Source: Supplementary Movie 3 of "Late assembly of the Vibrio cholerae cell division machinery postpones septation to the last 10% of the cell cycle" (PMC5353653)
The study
The authors tag division proteins of the curved, rod-shaped bacterium Vibrio cholerae (strain N16961) with fluorescent proteins and use time-lapse microscopy to ask where and when each one localises during the cell cycle.

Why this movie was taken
It follows two tagged proteins in the same cells, on an agarose pad at 30 °C with cephalexin (10 µg/ml), an antibiotic that blocks wall constriction, so cells grow into filaments. FtsK-YGFP, made from the native ftsK locus, marks a division protein that transports DNA between daughter compartments. DsbAss-mCherry-SPOR is an exported fusion of the E. coli FtsN SPOR domain, which binds denuded glycan strands in the cell wall. Two panels show the same field; from the colours, the top (green) should be FtsK and the bottom (red) SPOR. The matching figure has one frame every 4 min; the movie's own interval is not stated, and no clock or scale bar is visible in the frames seen.

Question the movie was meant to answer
Where along the cell does each of the two markers appear, and when does each appear relative to the other?

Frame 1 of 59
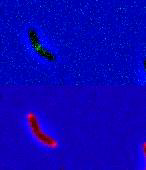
This *Vibrio cholerae* cell has already gathered FtsK near its middle, while the wall marker shows no midcell band. In *E. coli*, an FtsZ ring marks the division site and recruits FtsK, a membrane-anchored motor that moves chromosomal DNA through the closing septum; septal synthases and FtsN follow it (PMC9426451). Amidases then strip stem peptides from the septal wall, leaving the denuded glycans that SPOR domains bind. SPOR therefore reports wall processing, whereas FtsK reports assembly of the division machinery. Cephalexin inhibits the septal transpeptidase FtsI, so the cell should keep growing without completing constriction, and the movie can ask whether, and how much later, SPOR joins FtsK.

Here the curved cell is still short, with FtsK-YGFP in one weak focus about halfway between the poles and little signal elsewhere. The cell is slightly slimmer at that point, by roughly 15%, which may be an early constriction. SPOR lies along the whole cell body, as expected for a largely unbound periplasmic protein, and is brighter at both poles. One of those poles was made at the last division, so leftover denuded glycans may hold the marker there; a larger polar periplasm could also contribute. FtsK at midcell without SPOR suggests that the site is chosen before glycan processing becomes detectable, but one frame cannot establish the order.

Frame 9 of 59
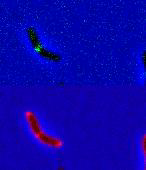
The division site starts processing its wall while the cell keeps elongating. SPOR first rises clearly above the cell body at the FtsK site in frame 4 and stays there in every later frame. By frame 9 it forms a band across the cell's width at about 1.6 times the cell-body signal, close to the level of the dimmer pole. SPOR thus follows FtsK to the same place, and amidases have probably begun exposing the denuded glycans that SPOR domains recognise (PMC6895207).

FtsK holds its midcell position, flickering between a compact focus and a band across the width, as expected for a ring seen edge-on. It shows no sustained gain, although it looks somewhat stronger at the end, so SPOR arrives without any large rise in FtsK. Both cell halves lengthen, for roughly 13% overall growth.

The cell is about a fifth narrower at this site than on either side, so a shallow constriction is probably present. In cephalexin-treated *E. coli*, FtsZ sites showed no membrane invagination (PMC5016829); here septal synthesis may have begun before the drug acted or may be only partly blocked, and either would supply wall for amidases to trim.

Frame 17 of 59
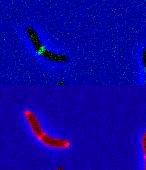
The division site now gains both machinery and processed wall. FtsK rises over about frames 9–13 to roughly one and a half times its earlier midcell level, then stays near that level with flicker, as a band across the cell's width. More FtsK has probably been captured by an FtsZ-based scaffold already in place, so its brightening reports a growing division machine rather than DNA transport. This gain comes after SPOR had already appeared here, so the two markers build up over overlapping periods even though FtsK was first.

SPOR at the FtsK site climbs further and reaches about 1.8 times the cell-body signal, equal to the poles. Denuded glycans are accumulating there, probably because amidases trim septal wall still being made. The shallow waist persists, about a quarter narrower than the flanking cell, with no sign of closing. Both halves lengthen, by nearly 20% overall, as expected if cephalexin spares side-wall growth.

A neighbouring cell, only partly in view, gains an FtsK focus during this interval, showing that assembly can still begin under the drug. Its SPOR timing cannot be judged at the image edge.

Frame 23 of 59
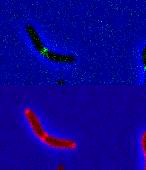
Processed wall keeps accumulating at the division site while FtsK there declines. From frame 18 SPOR at midcell is 1.8–2.0 times the cell-body signal, and from then on it usually outshines the poles. Denuded glycans are probably being made at this site faster than they are removed, by amidases trimming wall still built despite partial FtsI inhibition.

FtsK stays high until about frame 20 and then falls over the last three frames, ending roughly a third below its recent level. The band remains in place, so the site is not lost; FtsK may be exchanging with the rest of the membrane, though a change of focus could also dim it. SPOR does not fall with it, which shows that the wall mark need not track the amount of FtsK present.

The waist deepens a little, leaving the cell just under 30% narrower here than beside it, so limited constriction appears to continue. The cell lengthens by roughly 10%, both halves contributing. The neighbour keeps its FtsK focus at the image edge.

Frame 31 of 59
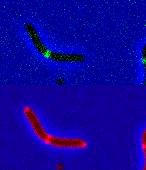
The division site regains the FtsK it had lost. After a low point at frame 24, midcell FtsK recovers by frame 25 and, with flicker, ends close to its earlier maximum, so the decline was a fluctuation in a persisting machine. For most of the interval FtsK is strongest on the cell's outer curve, which suggests an uneven ring, with focus as another possibility. A weaker, dispersed FtsK signal along the cell body also rises from about frame 27, as if the cell now holds more FtsK than this one site takes up.

SPOR strengthens slightly to about 2.0–2.3 times the cell-body signal and stays brighter than both poles. Denuded glycans are therefore plentiful here, perhaps with amidase trimming nearly balanced by glycan removal.

The waist is as deep as it has been so far, about 30% narrower than the cell beside it, yet it does not close. Cephalexin thus seems to stall constriction after a shallow start rather than prevent it altogether. The cell lengthens by roughly 17%, shared about equally by both halves. The neighbour's SPOR also becomes brighter beside its FtsK focus, to about twice its cell-body level.

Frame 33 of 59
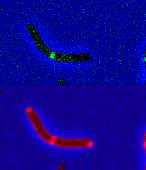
The division site stays assembled without constricting further. FtsK first lies as a band across the cell's width, then resolves into two unequal spots near opposite edges, as expected for a ring seen side-on, and ends as a compact focus on the outer curve. A tightening ring would also look compact, but the waist does not deepen with it: the cell remains a little under 30% narrower here than beside it. Uneven FtsK around a ring of steady diameter is the simpler reading, and similar compact phases have come and gone before.

SPOR remains a midcell band at the same site, about 2.2 times the cell-body signal and brighter than the poles, with no gain beyond flicker. The store of denuded glycans is therefore maintained, either because trimming continues or because little is removed.

The dispersed FtsK along the cell body stays raised, so the cell seems to have FtsK to spare. Both halves lengthen, by roughly 5% overall, keeping the site central while side-wall synthesis continues under the drug.

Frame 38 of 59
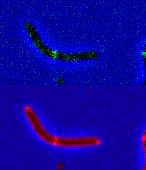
The division site begins to relax although its machinery is still assembled. The cell was a little under 30% narrower at midcell at the start of the interval; by the end it is only about 20% narrower than beside it. The constriction is therefore opening rather than closing, perhaps because turgor and new wall widen a septum that FtsI can no longer build inward.

FtsK spreads from its compact focus on the outer curve to a band across the full width, shifts toward the inner side, becomes compact on the outer side again, and ends as a more diffuse full-width band. FtsK is probably distributed unevenly around the ring, with patches that move or exchange, although focus and noise could add to the effect. Its amount ends at the low side of its recent range, while dispersed FtsK along the cell body stays at roughly twice its level before frame 25, so the site may be starting to lose its hold on FtsK.

SPOR is steadier, holding its band at about twice the cell-body signal, so denuded glycans persist while the waist opens. Both halves lengthen, by roughly 12% overall, as expected if cephalexin spares side-wall growth. The neighbour again shows bright SPOR beside its FtsK focus, which strengthens the evidence for co-localisation there but not for order.

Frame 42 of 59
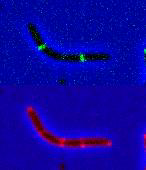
The cell abandons its stalled division site and builds a new one in each half. FtsK appears in the straighter half at frame 39, while still at midcell. By frame 40 midcell FtsK has faded to a trace and the curved half has a site too; both new bands then brighten, about 30% of the cell length from each pole. Each soon holds about as much FtsK as the old site did. The loss from midcell alone cannot supply both, and dispersed FtsK along the body falls at the same time, so the new sites probably draw on that pool as well. An FtsZ scaffold probably moves first, likely to gaps between segregating chromosomes; SlmA acts in nucleoid occlusion and division licensing in *V. cholerae* (PMC5519180).

The shallow midcell waist remains partly relaxed, about 15–20% narrower than its surroundings, while the filament lengthens by roughly 8%. SPOR stays at midcell, so denuded glycans there outlast the machinery.

SPOR joins the new sites quickly: it is clear in the straighter half at frame 40 and in the curved half at frame 41, each about one frame after FtsK, and both bands strengthen by frame 42. This repeats the FtsK-first order with a very short lag.

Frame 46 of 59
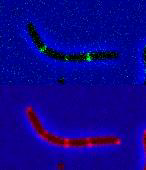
The two new division sites are holding, and wall processing is catching up with them. FtsK stays as a band at each new site, stronger in the straighter half. SPOR strengthens across the straighter half's site until it nearly matches the midcell band, and at the curved half's site it rises more slowly, to about 1.5 times the adjacent cell body. Both SPOR bands were weak when FtsK was already near full strength, so the delay lies more in building up denuded glycan than in its first appearance. Septal synthases and amidases probably need time at the site to do this.

The cell also becomes about 15–20% narrower at both new sites, where no narrowing existed before FtsK came. The new machines therefore seem to begin a shallow constriction too, again without closing it.

The midcell SPOR band stays narrow while the filament lengthens by roughly 10%, with growth on both sides of it. This suggests new side wall is inserted beside it rather than within it, leaving the old septal glycans in place. A weak FtsK spot reappears at this old band in the last frame; one frame cannot show whether FtsK returns. The neighbour's edge focus fades, and its SPOR fades with it, so that cell has probably moved out of view.

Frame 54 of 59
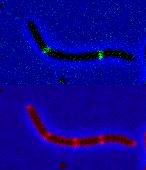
The cell has committed its division machinery to the two newer sites, and wall processing is established at both. FtsK stays as a band at each site, flickering without clear gain. SPOR at the curved half's site brightens until it matches the straighter half's, and both now stand about twice above the adjacent cell body, as the old midcell band does. The weak midcell FtsK spot does not recur, so the machinery has left that site. SPOR nevertheless persists there, where old denuded glycans evidently turn over slowly.

The cell's outline follows FtsK rather than SPOR. The old midcell waist is now almost gone, while the cell is about a fifth narrower at both newer sites. A shallow constriction apparently needs the machinery in place to be held, whereas the SPOR mark does not.

The filament lengthens by roughly 15%, with all four segments between poles and sites contributing, so side-wall growth continues while full constriction stays blocked. The angle between the arms flanking the curved half's site increases only slightly, and the straighter half's outer arm curves the opposite way. Friction with the agarose probably buckles the growing filament.

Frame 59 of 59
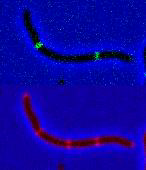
The filament ends with two active division sites and one relic. FtsK stays in bands across both newer sites, flickering without a lasting gain. SPOR marks these sites and also the old midcell, where FtsK does not return. The midcell band stays narrow as the wall on both sides elongates, so its denuded glycans are probably little diluted by new insertion and only slowly degraded; relative to the cell body the band does not fade.

The cell remains roughly 15–20% narrower at the two sites that carry FtsK, while the old midcell has nearly regained full width. None of the constrictions closes, as expected with FtsI inhibited. The filament lengthens by roughly 10%. The bend at the curved half's FtsK site keeps about the same overall angle while its arms swing round, so shifting friction with the agarose is moving the filament.

Overall, the movie supports FtsK arriving before SPOR, by about one frame at the two newer sites, and SPOR outlasting FtsK at midcell. SPOR therefore reports past as well as current wall processing.

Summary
V. cholerae* builds its division machine in steps. In *E. coli*, FtsZ recruits FtsK, then septal synthases and amidases make and trim wall, leaving denuded glycans that SPOR binds. At frame 1 this cell already had FtsK at midcell, while SPOR lay around the cell body and brighter at the poles. SPOR appeared at midcell at frame 4, matched the poles by about frame 17 and usually exceeded them afterwards. FtsK rose by about half over frames 9–13, dipped around frames 22–24 and recovered. A shallow waist formed at midcell, deepest around frames 24–31 at about 30%, but never closed. Dispersed FtsK along the body rose from about frame 27. At frames 39–40 FtsK left midcell and assembled about 30% of the cell length from each pole; SPOR followed at frames 40–41 and approached its full level around frames 45–51. The midcell waist relaxed, while the newer sites narrowed by about a fifth. At frame 59 SPOR still marked the old midcell. The filament lengthened roughly 3-fold without dividing. The interval is not stated, so I give times in frames; at the figure's 4 min, the movie would span nearly 4 h.

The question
Both markers appear at the same division sites, first midcell and later one site in each half; SPOR also marks poles and the abandoned midcell. FtsK comes first. At midcell the lag was at least 3 frames (FtsK at frame 1, SPOR at frame 4), and its true start precedes the movie. At the newer sites the first detectable SPOR follows FtsK by about one frame (39 to 40 in the straighter half, 40 to 41 in the curved half), but SPOR reaches full strength several frames after FtsK. The movie answers location clearly and order well. SPOR's periplasmic background could hide its earliest binding, cephalexin may alter the delay, and essentially one filament is followed.

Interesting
First, FtsK leaves midcell as two new sites form. Each new site soon holds about as much FtsK as the old one, while the dispersed signal falls, so a spare pool probably helps to fill them. The relocation is clear; its cause is a guess, perhaps new gaps opening between chromosomes. Imaging FtsZ with labelled nucleoids, with and without SlmA, and photoconverting midcell FtsK would test it.

Second, SPOR stays at old midcell as a narrow band for about 19 frames after FtsK largely leaves. Denuded glycans may be long-lived and excluded from side-wall insertion. Persistence is clear; the explanation is moderately likely. In *E. coli*, lytic transglycosylases degrade denuded glycans, and mutants lacking them bind more SPOR (PMC12288456). Pulse-chase with fluorescent D-amino acids, FRAP of SPOR, and such mutants in *V. cholerae* would test it.

Third, shallow waists come and go with FtsK, not with SPOR. Cephalexin-treated *E. coli* showed no membrane invagination at FtsZ sites (PMC5016829), so constriction here may have begun before the drug acted or be only partly blocked; at the newer sites it arises under the drug, which favours a partial block. The width change is small at this resolution. A membrane dye, electron cryomicroscopy and a range of cephalexin doses would test it.

